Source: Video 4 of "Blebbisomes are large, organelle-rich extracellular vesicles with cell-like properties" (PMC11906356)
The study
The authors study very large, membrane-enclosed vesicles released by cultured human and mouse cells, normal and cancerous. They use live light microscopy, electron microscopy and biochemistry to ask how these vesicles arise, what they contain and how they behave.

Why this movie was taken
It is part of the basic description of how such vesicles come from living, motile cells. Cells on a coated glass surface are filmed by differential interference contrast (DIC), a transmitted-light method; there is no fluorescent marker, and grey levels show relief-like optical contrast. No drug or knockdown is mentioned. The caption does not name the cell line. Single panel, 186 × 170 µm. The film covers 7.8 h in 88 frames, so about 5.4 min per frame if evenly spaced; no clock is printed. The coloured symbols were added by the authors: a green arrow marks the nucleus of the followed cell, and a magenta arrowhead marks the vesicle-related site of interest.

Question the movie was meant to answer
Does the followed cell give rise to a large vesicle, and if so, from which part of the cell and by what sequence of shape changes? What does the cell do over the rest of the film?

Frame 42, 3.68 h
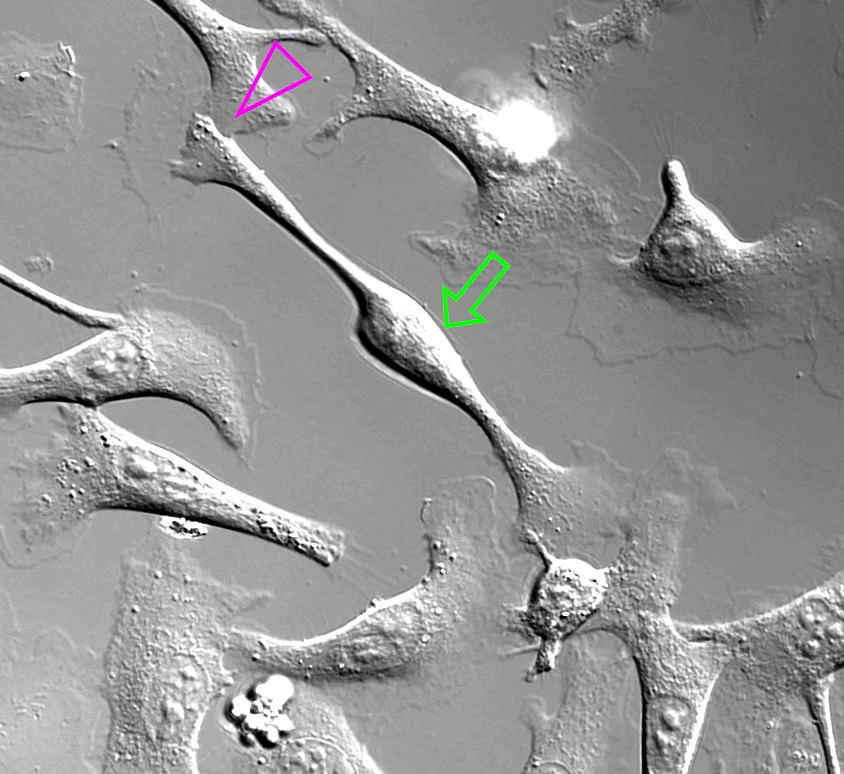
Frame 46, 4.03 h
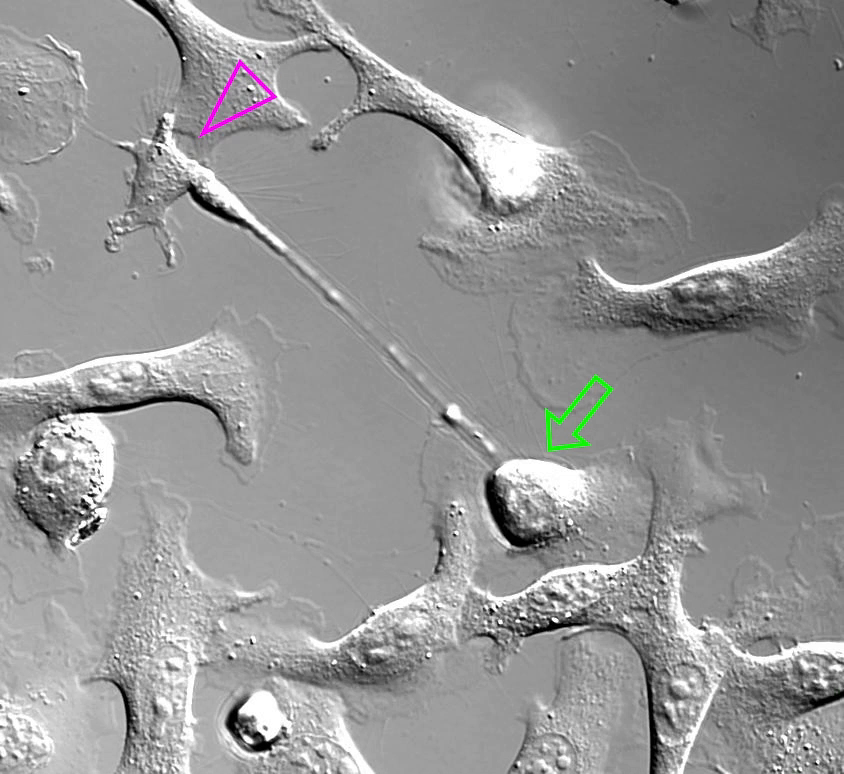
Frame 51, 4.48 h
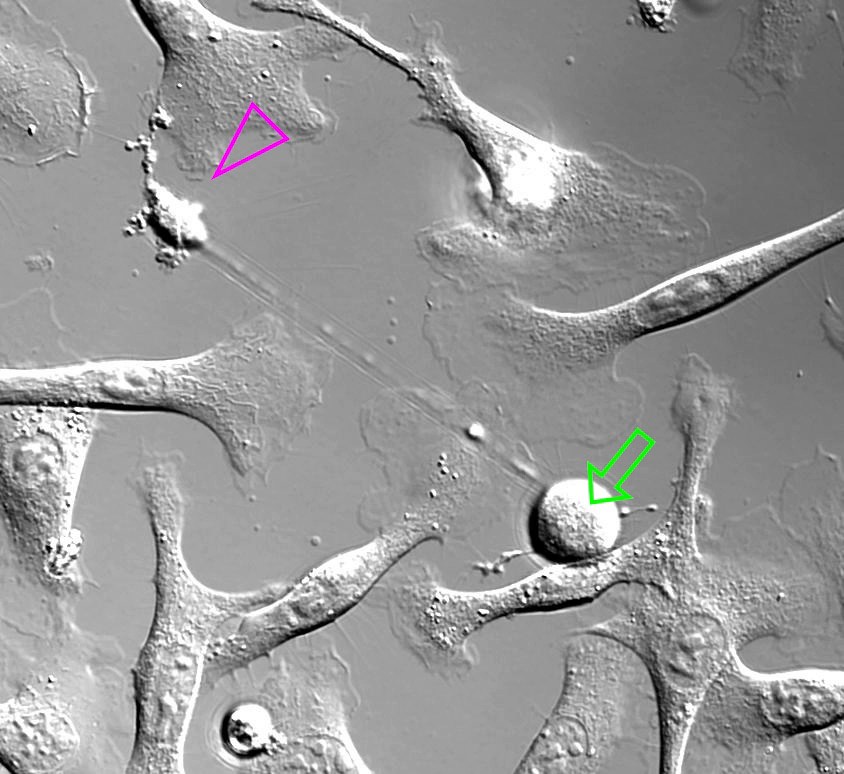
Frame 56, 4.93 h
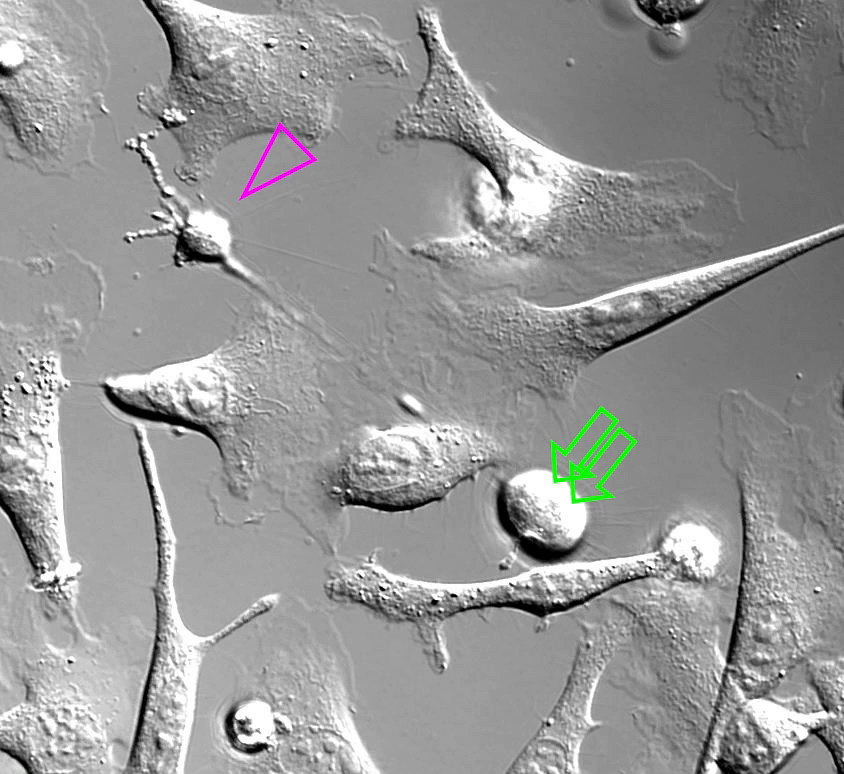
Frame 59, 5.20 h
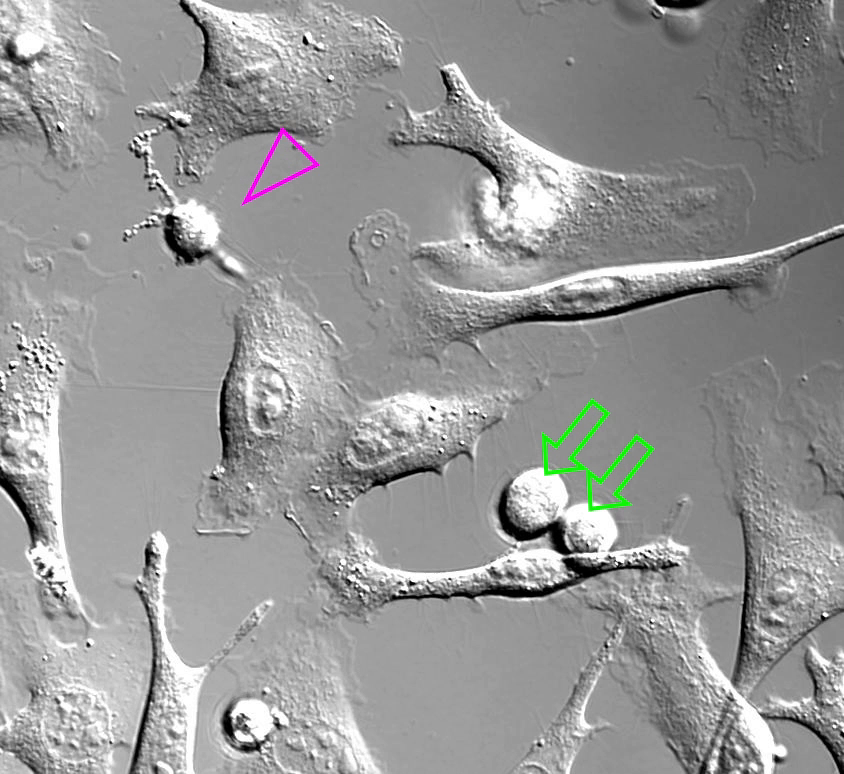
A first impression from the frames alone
A nucleus-free trailing foot becomes a large vesicle, and its shaft is lost during the parent's cytokinesis. Frames: the swollen foot stays gripped as the body leaves and condenses while the cell is round. Its shaft is still traceable at 5.02 h. It has gone from the cell side by 5.11 h, the interval in which the furrow narrows to a thin connection. A short rod then lies beside the fragment, which jumps about 4 µm away from the cell. Inference: changes in cortical tension or shape at anaphase and furrowing could load or sever the tube, linking shedding to the cell cycle. Coincidence is possible, since the shaft had thinned for over an hour. The break itself is unseen.

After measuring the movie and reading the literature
Dividing cell's left-behind foot pinches off
In one filmed cell, the tube to a left-behind piece of tail shortened for about half an hour and then snapped back in the same five minutes as the cell split, but nothing shows that division cut the tube.

The tests that would decide the cause could not be run: there is one dividing, tethered cell (1 of 1), sampled every 5.4 min without a membrane label, and none of the five other movies opened repeats the case. Whether furrowing breaks the tube therefore cannot be told.

What is seen is clear. A migrating cell keeps hold of the glass with its trailing foot, moves off along a drawn-out tube, rounds up and divides; the foot stays and becomes the vesicle. A bead near the cell end of the tube travels outward with the cell until frame 50, then runs back: its distance from the foot falls from 81 to 52 µm by frame 57. The bead-to-cell stretch loses about three quarters of its contrast over frames 50 to 53, though it reads higher again once a neighbour covers it, and faint lines still reach the cell. The tube was thus changing for about 38 minutes before the furrow, first clear at frame 57.

Between frames 57 and 58 the bead-like end closes from 52 to about 23 µm and the foot shifts 4 µm away from the cell. Recoil is the simplest reading, so a load-bearing link probably lasted until then. The furrow narrows in that same interval. This is the strongest evidence for the first reader's idea and against simple early severance.

Against the idea, the pole facing the foot moves about 10 µm toward it before the break, slackening the span; it moves back 2.7 µm at frame 58, which could be cause or recoil. Neighbours are a good alternative: one body sits across the cell-side path and another pushes its edge over the tube at frames 57-58. Of five breaks seen, two had a spread, nucleated parent: a neighbour's tail at frames 80-82 and Video 5 field 1. Division is not required in those two. Video 5 field 3 and Video 6 cannot be scored for cell-cycle state.

The source caption already says this cell divided after the vesicle formed and compares the two separations. It may mean formation rather than release; the movie adds that the last recoil overlaps furrowing. Melanoma work had described large vesicles from extremities that fail to retract during division, bridged to the rounded body. What remains new is one timing coincidence. I give the furrow-trigger idea about 8%.

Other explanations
A. Anaphase or furrowing breaks the tube (about 8%). For: same 5.4 min interval; 2.7 µm back-movement at frame 58. Against: n=1; earlier shortening; pole approaches the fragment before the break; the back-movement may follow release.
B. Neighbour cells sever, lift or release the shaft (about 22%). For: one body lies on the bead-to-mother path in frames 54-57 and another advances its ruffling edge over the shaft in 57-58. Against: lamellae overlapped the shaft from about frame 50 without rupture; no cut seen.
C. Cell-side tube already cut at frames 52-53, later motion being a cut end on adhesive tracks (overlaps B and the main reading). For: contrast minimum at 53. Against: faint lines still reach the cell, so a thin tether cannot be excluded.
D. Splice, drift or display artefact: rejected; frame-to-frame change 17-20 grey levels and shift under 2 px at the event. Landmark templates are reliable only through frame 53.
Remaining about 5%: undetermined.

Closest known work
PMC10799373 (passages opened) is nearest: in FEMX-I melanoma cells, 2-6 µm EVs with lipid droplets and mitochondria come from extremities that do not fully retract during division, stay joined to the rounded body by a membrane bridge and can detach. Same: retained extremity, rounded cell, bridge, large EV. Differs: smaller EVs, and no break-to-furrow timing in the passages read.
PMC11776279 (passages opened): review of these EVs at mitotic rounding, with persistent integrin adhesion as candidate.
PMC11906356 (source, passages opened): nanotube severance and division of this same cell.
Left as new: only the single-cell timing of snap against furrow.
Abstracts only: PMC9106588, PMC10104879, PMC10165398.

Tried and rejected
Cell-side contrast as a severance clock: not usable after frame 53 because a neighbour fills the strip; values go against a simple loss. Template registration: reliable for the dots in frames 48-53 only. Automatic bead pick at frame 59 fell on the saturated fragment and was replaced by a manual reading. Video 6 as a second mitotic case, or as a clean interphase control: neither holds, as the parent is round but no division follows by frame 77. Video 5 field 3 as a control: parent out of view at the break. Earlier draft statement that other fragment shifts reached only 14 px was wrong and is corrected. Searches 31, 35 and 36 gave nothing closer.

